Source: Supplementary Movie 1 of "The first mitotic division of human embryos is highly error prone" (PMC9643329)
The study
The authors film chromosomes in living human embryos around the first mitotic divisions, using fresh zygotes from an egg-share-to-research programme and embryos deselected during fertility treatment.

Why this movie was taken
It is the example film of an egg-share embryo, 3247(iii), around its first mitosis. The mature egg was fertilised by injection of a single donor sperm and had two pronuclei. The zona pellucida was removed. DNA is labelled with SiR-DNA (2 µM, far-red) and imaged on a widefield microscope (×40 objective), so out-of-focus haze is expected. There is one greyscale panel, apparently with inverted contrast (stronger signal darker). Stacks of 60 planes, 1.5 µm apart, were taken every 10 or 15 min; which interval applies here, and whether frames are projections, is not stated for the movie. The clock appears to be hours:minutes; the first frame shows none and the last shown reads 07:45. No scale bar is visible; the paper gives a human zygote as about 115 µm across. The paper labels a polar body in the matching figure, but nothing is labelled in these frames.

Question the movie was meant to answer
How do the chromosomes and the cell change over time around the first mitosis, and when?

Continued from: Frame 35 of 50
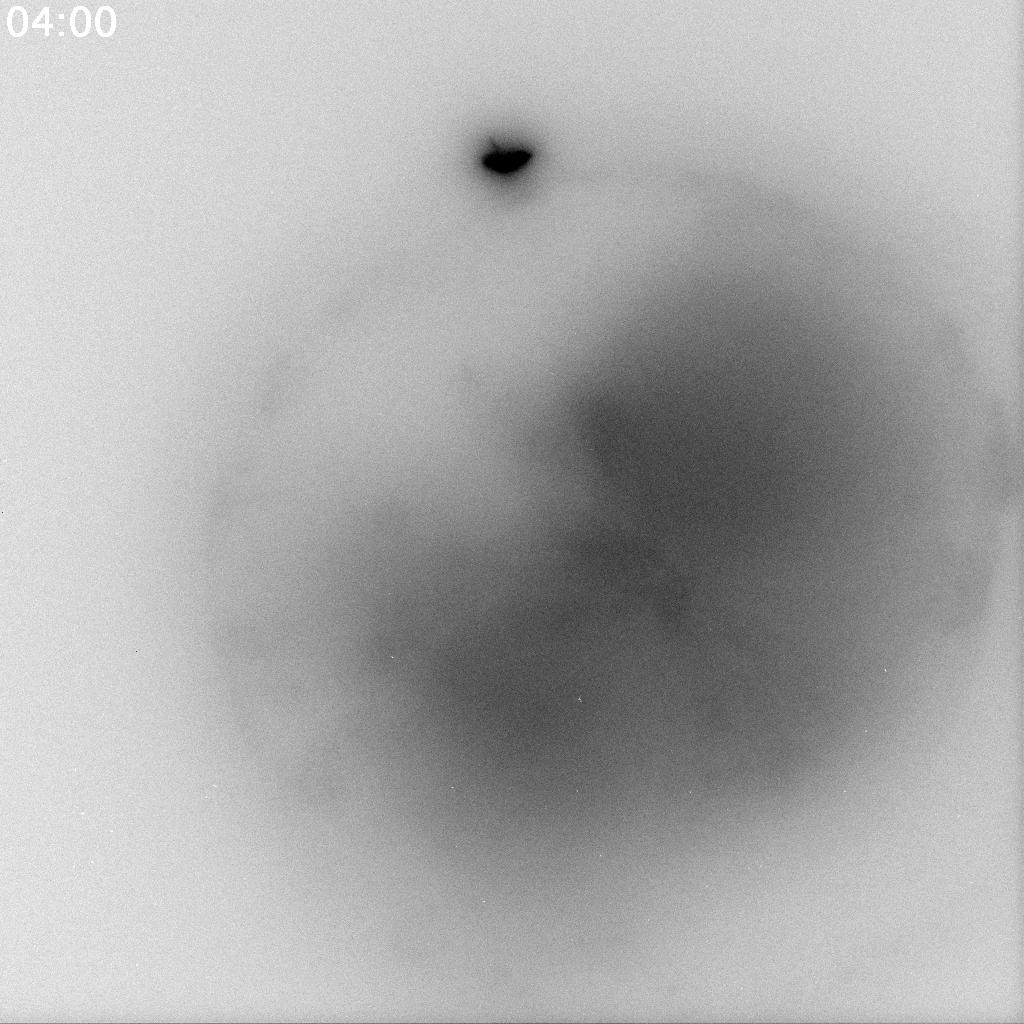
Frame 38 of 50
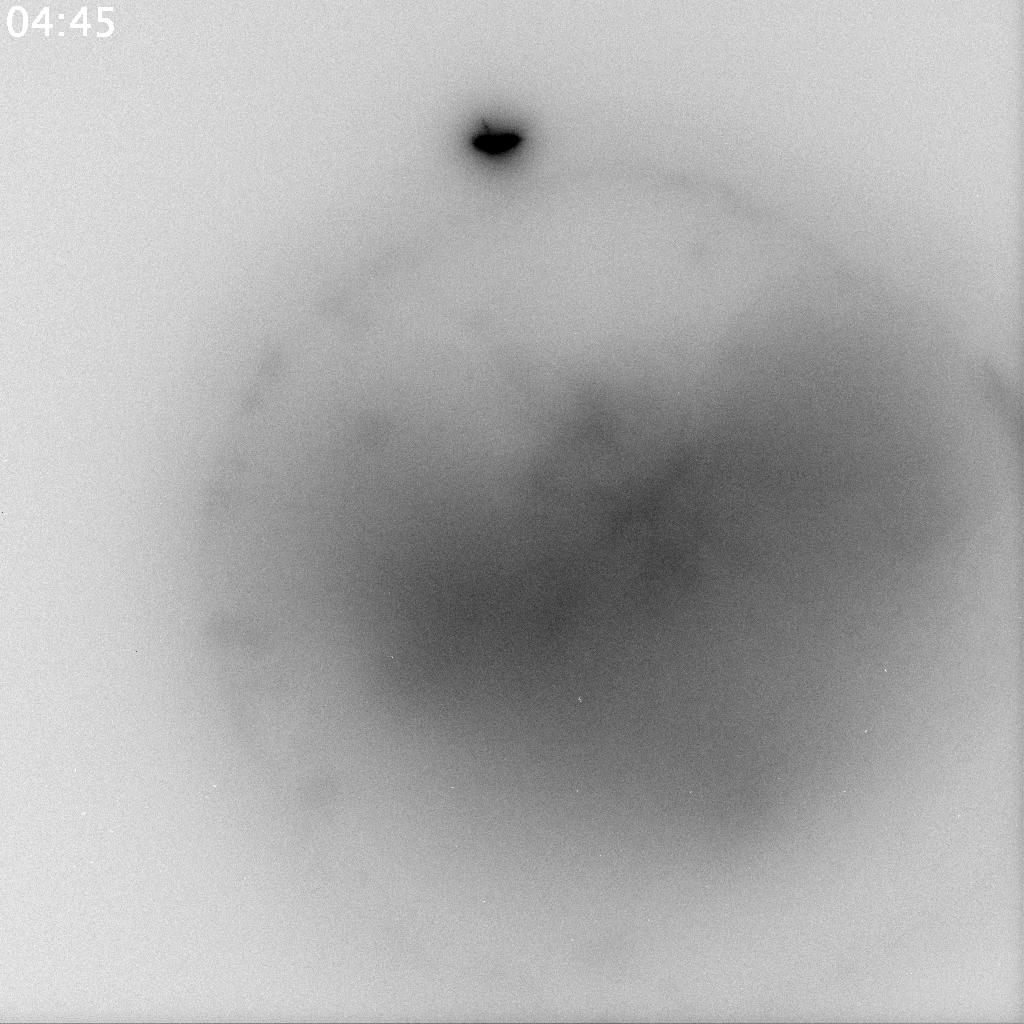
The embryo is still rearranging after cleavage, but more slowly and smoothly than at 03:30. Both dense cytoplasmic lobes swing in the same rotational sense. The cleft between them becomes shallower and the pale zone shifts into a cap beneath the polar body, which itself moves only slightly. The faint outline around them holds its place and sharpens.

The cells therefore seem to turn within a stable envelope. Daughters rolling or overlapping in depth explain this most simply. Cortical flow within a shared cytoplasm would need the furrow to have regressed, which has not been seen.

The diffuse patch traced from the larger daughter's chromatin moves with the rotation, deeper into the embryo and away from the polar body. It becomes more distinct by 04:30, probably as a decondensed nucleus out of focus, although no rim is visible and organelle-rich cytoplasm could look similar.

The ragged density at the cleft base persists but changes shape each frame, and a faint mound rises beside it by 04:45. Overlapping cortex, fragments or organelles seem more likely than chromatin, since the larger daughter's presumed chromatin lies elsewhere. The sister nucleus is not identified, so interphase entry is still inferred.

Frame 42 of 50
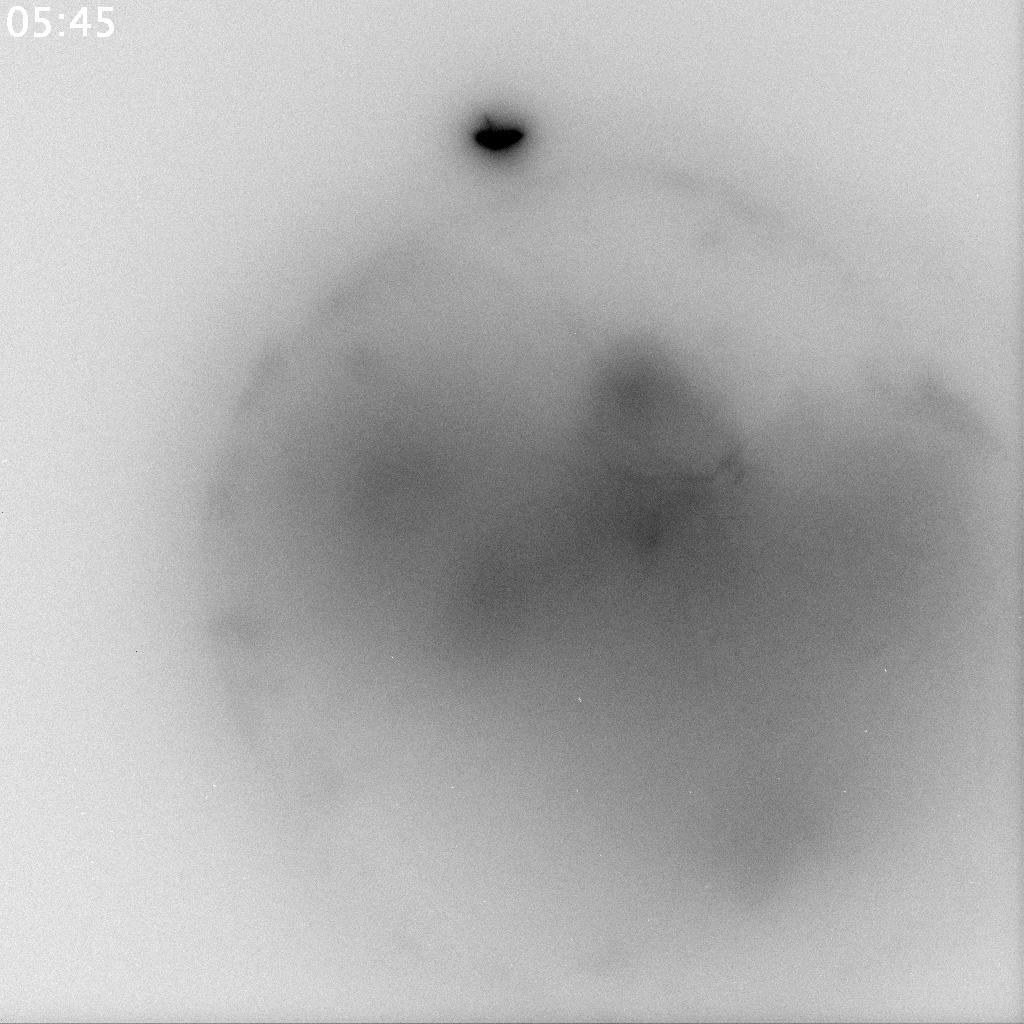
The embryo keeps remodelling after cleavage, and a smaller, distinct compartment seems to be emerging between the two main lobes. The faint mound seen at 04:45 rises steadily into a dome with a clearer edge by 05:30. By 05:45 a thin line and a small kinked structure mark its base. These could be membrane where cells meet, making the dome a fragment or part of a blastomere rolling into view. A cortical protrusion or fold is also possible, and the line alone does not show that a cell has separated.

The lobe on one side of the dome sinks from the pale cap while the opposite lobe spreads up to the outer outline. The polar body barely moves, so this is internal rearrangement more than whole-embryo drift.

Each main lobe now holds a diffuse dense patch. The one deep in the larger lobe is the patch traced from that daughter's chromatin. Another appears in the rising lobe by about 05:15 and strengthens, making it a candidate for the sister nucleus, although a second, elongated density lies close by. None has a resolved nuclear rim, and uneven cytoplasmic dye or overlap could look the same. No new chromosome condensation is evident.

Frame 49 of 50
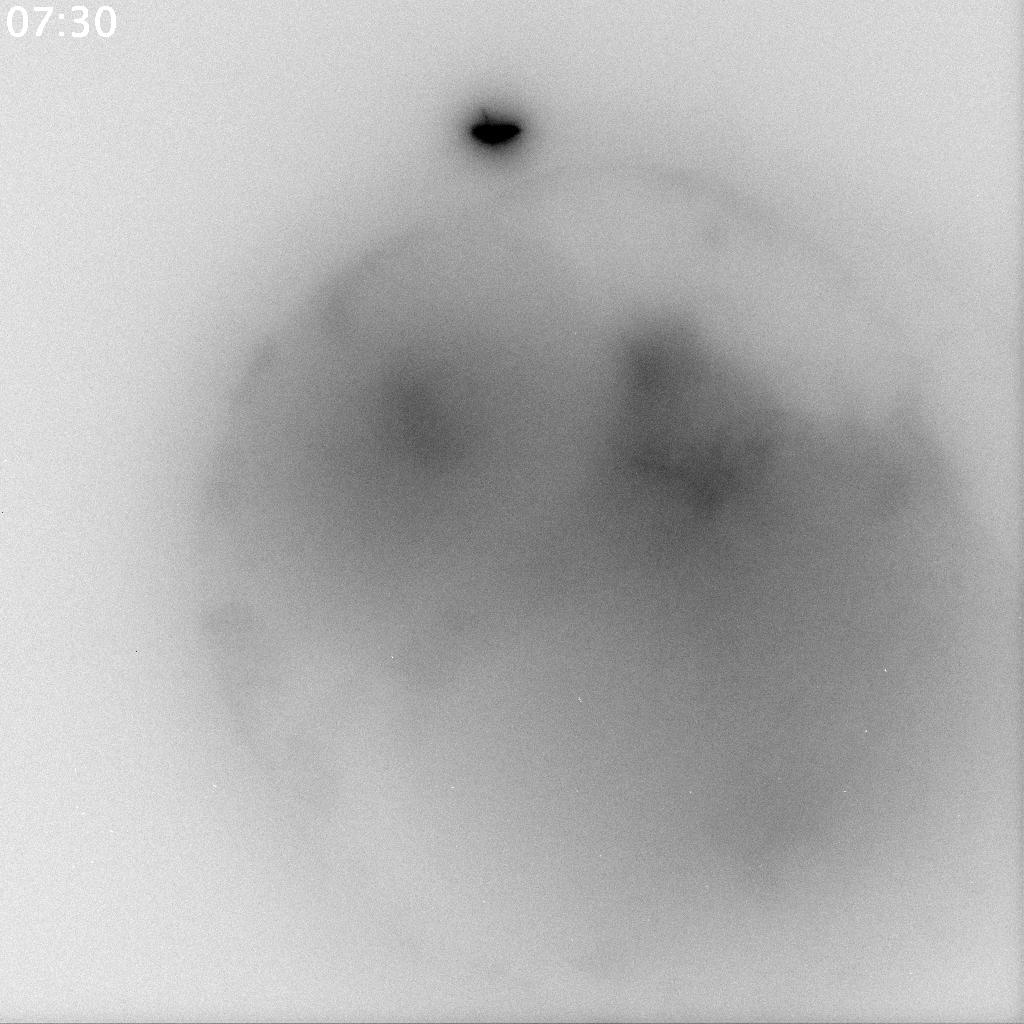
The embryo's rearrangement is slowing, and it now looks like two cells in interphase lying within one outer outline. One lobe rises gradually into the pale cap and gains a smooth, rounded upper edge by about 07:00. Inside it, the diffuse patch shifts toward the polar body and becomes a compact, persistent density from about 06:30. This is probably a decondensed nucleus just out of focus, although no rim is resolved and organelle-rich cytoplasm could look similar. The elongated density nearby thins to a faint oblique streak.

A paler gap runs from the cap down between this lobe and the dome, and continues obliquely under the lobe. The larger lobe beyond it also has a smooth edge facing the gap, so the border between two blastomeres can now be followed over much of its length. The larger lobe keeps its own diffuse patch, traced from the chromatin seen after anaphase, though it fades slightly.

The dome stops rising and becomes a blunter block, its steep side facing the rounded lobe. It remains broadly continuous with the larger lobe, which makes a protrusion or fold of that blastomere, or a fragment pressed against it, more plausible than a third cell. The line at its base is sharpest at 06:00-06:30, then becomes a short, oblique streak, as a contact membrane tilting would.

Abscission is not shown directly. No second mitosis is evident.

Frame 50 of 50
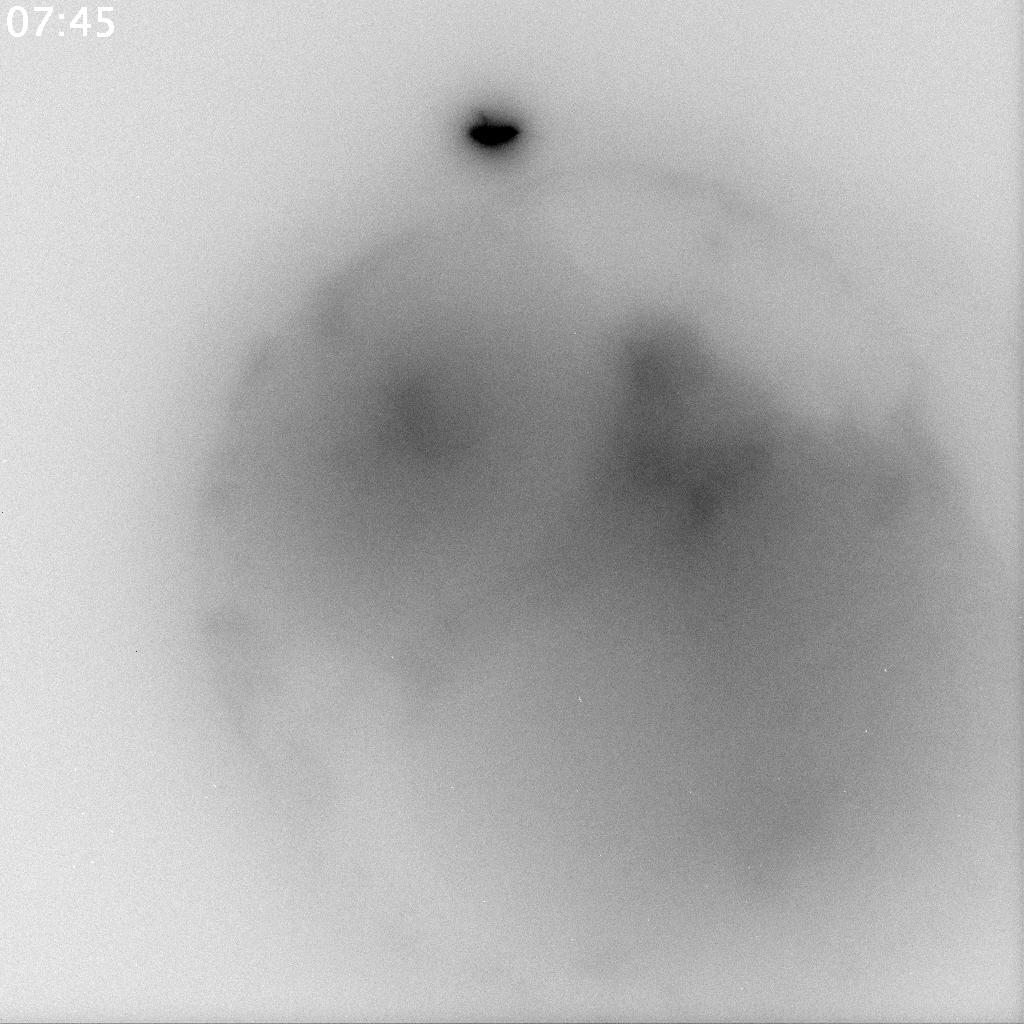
The embryo is almost unchanged over these last 15 minutes, which fits cells resting in interphase after cleavage. The presumed nucleus in the smaller, rounded lobe stays diffuse and in place, as does the fainter patch in the larger lobe, and the paler gap between the lobes persists. The polar body and outer outline barely move. The block beside the gap keeps its steep side but softens slightly, and the streak at its base shortens into a small spot. That is little more than the variation between neighbouring frames, so it could be a tilting contact or slight defocus.

About five and a half hours after anaphase, no chromosomes have recondensed. That is expected, since the two-cell stage in human embryos usually lasts roughly half a day. The best-supported sequence is pronuclear breakdown, one pronucleus about a frame before the other, just before and around 00:00, a plate by 00:30, anaphase by 02:15, furrowing by 02:45 and two cells by the end. Completed abscission and one intact nucleus per daughter remain unproven, because the border between the cells is only partly resolved and no nuclear rim is visible.

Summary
A human zygote must release two parental genomes from separate pronuclei, gather them on a spindle, separate sister chromatids and divide its cytoplasm. SiR-DNA follows the chromatin, while spindle and envelopes remain unseen. Before the clock starts, chromatin sharpens into a band between two rounded pale areas, the apposed pronuclei, which turn together with it. One pale area is nearly gone a frame before 00:00 and the other fades by 00:15, suggesting staggered envelope breakdown. Two irregular clusters lie in the cytoplasm at 00:00, join by 00:15 and form a probable metaphase plate by 00:30. The plate rotates slightly and persists until 02:00. Two parallel sets appear by 02:15, when separase has presumably cut cohesin, and are well apart by 02:30. A furrow, probably driven by an actomyosin ring, appears by 02:45 and is deep by 03:00. Chromatin then fades through decondensation, defocus or both, but the larger daughter's can be traced as a diffuse patch. From 03:15 the daughters draw in and turn beneath a faint outer outline until motion slows near 07:00. At 07:45 a smaller rounded lobe and a larger one, parted by a pale gap, each hold a diffuse patch, probably interphase nuclei.

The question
The movie answers this largely. It is clear on chromosome timing: pronuclear areas lost over frames 18–20, two clusters at 00:00 (frame 19), a plate by 00:30 (frame 21), anaphase between 02:00 and 02:15 (frames 27–28) and a furrow by 02:45 (frame 30). Plate to anaphase therefore takes roughly 1.5–2 hours, whereas anaphase to deep furrow takes under an hour. Counted from 00:00, furrowing at about 165 minutes is close to the mean of roughly 150–155 minutes from pronuclear breakdown in other human zygotes (PMC11199590). Envelope breakdown is inferred from the pale areas, and the earlier frames carry no clock. The outcome is probably two cells, but the border between them is only partly resolved and no nuclear rim is seen. No lagging chromosome is evident and the two sets have similar total signal, but haze, defocus and 15-minute sampling could hide a laggard, so accurate segregation is unproven.

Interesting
1. The pronuclei seem to break down about one frame apart, and the chromosomes then appear as two touching clusters, the looser one beside the late pale area. These are probably the parental genomes still apart, as dual-spindle assembly in bovine zygotes would predict; there, staggered breakdown is common but differs by only minutes (PMC8563290). Defocus could exaggerate the lag here. Confidence is moderate for the order and for two genomes, and nil for which is maternal. Imaging an envelope marker and microtubules with parent-specific chromosome labels would test this.

2. The plate persists for at least 90 minutes while becoming denser and rotating by about 30 degrees after 01:15. Slow attachment could be holding the spindle checkpoint on, or anaphase timing could be intrinsically slow; the near-typical overall timing gives no sign of an unusual delay. Confidence is high for the duration and low for the cause. Imaging kinetochore Mad2, or inhibiting Mps1 in research embryos, would separate these.

3. The daughters pull away from a stable faint outline from 03:15, then turn within it for hours. The outline continues an arc present around the zygote's shoulder before cleavage, so it is more likely a residual coat than a new bleb. Another embryo in the study has a similar patchy outline before it divides, while one without it cleaves into two freely separating spheres. Confidence is high for the rearrangement, moderate for the coat and low for what drives the turning. A membrane dye with three-dimensional imaging, plus a zona-intact comparison, would help.

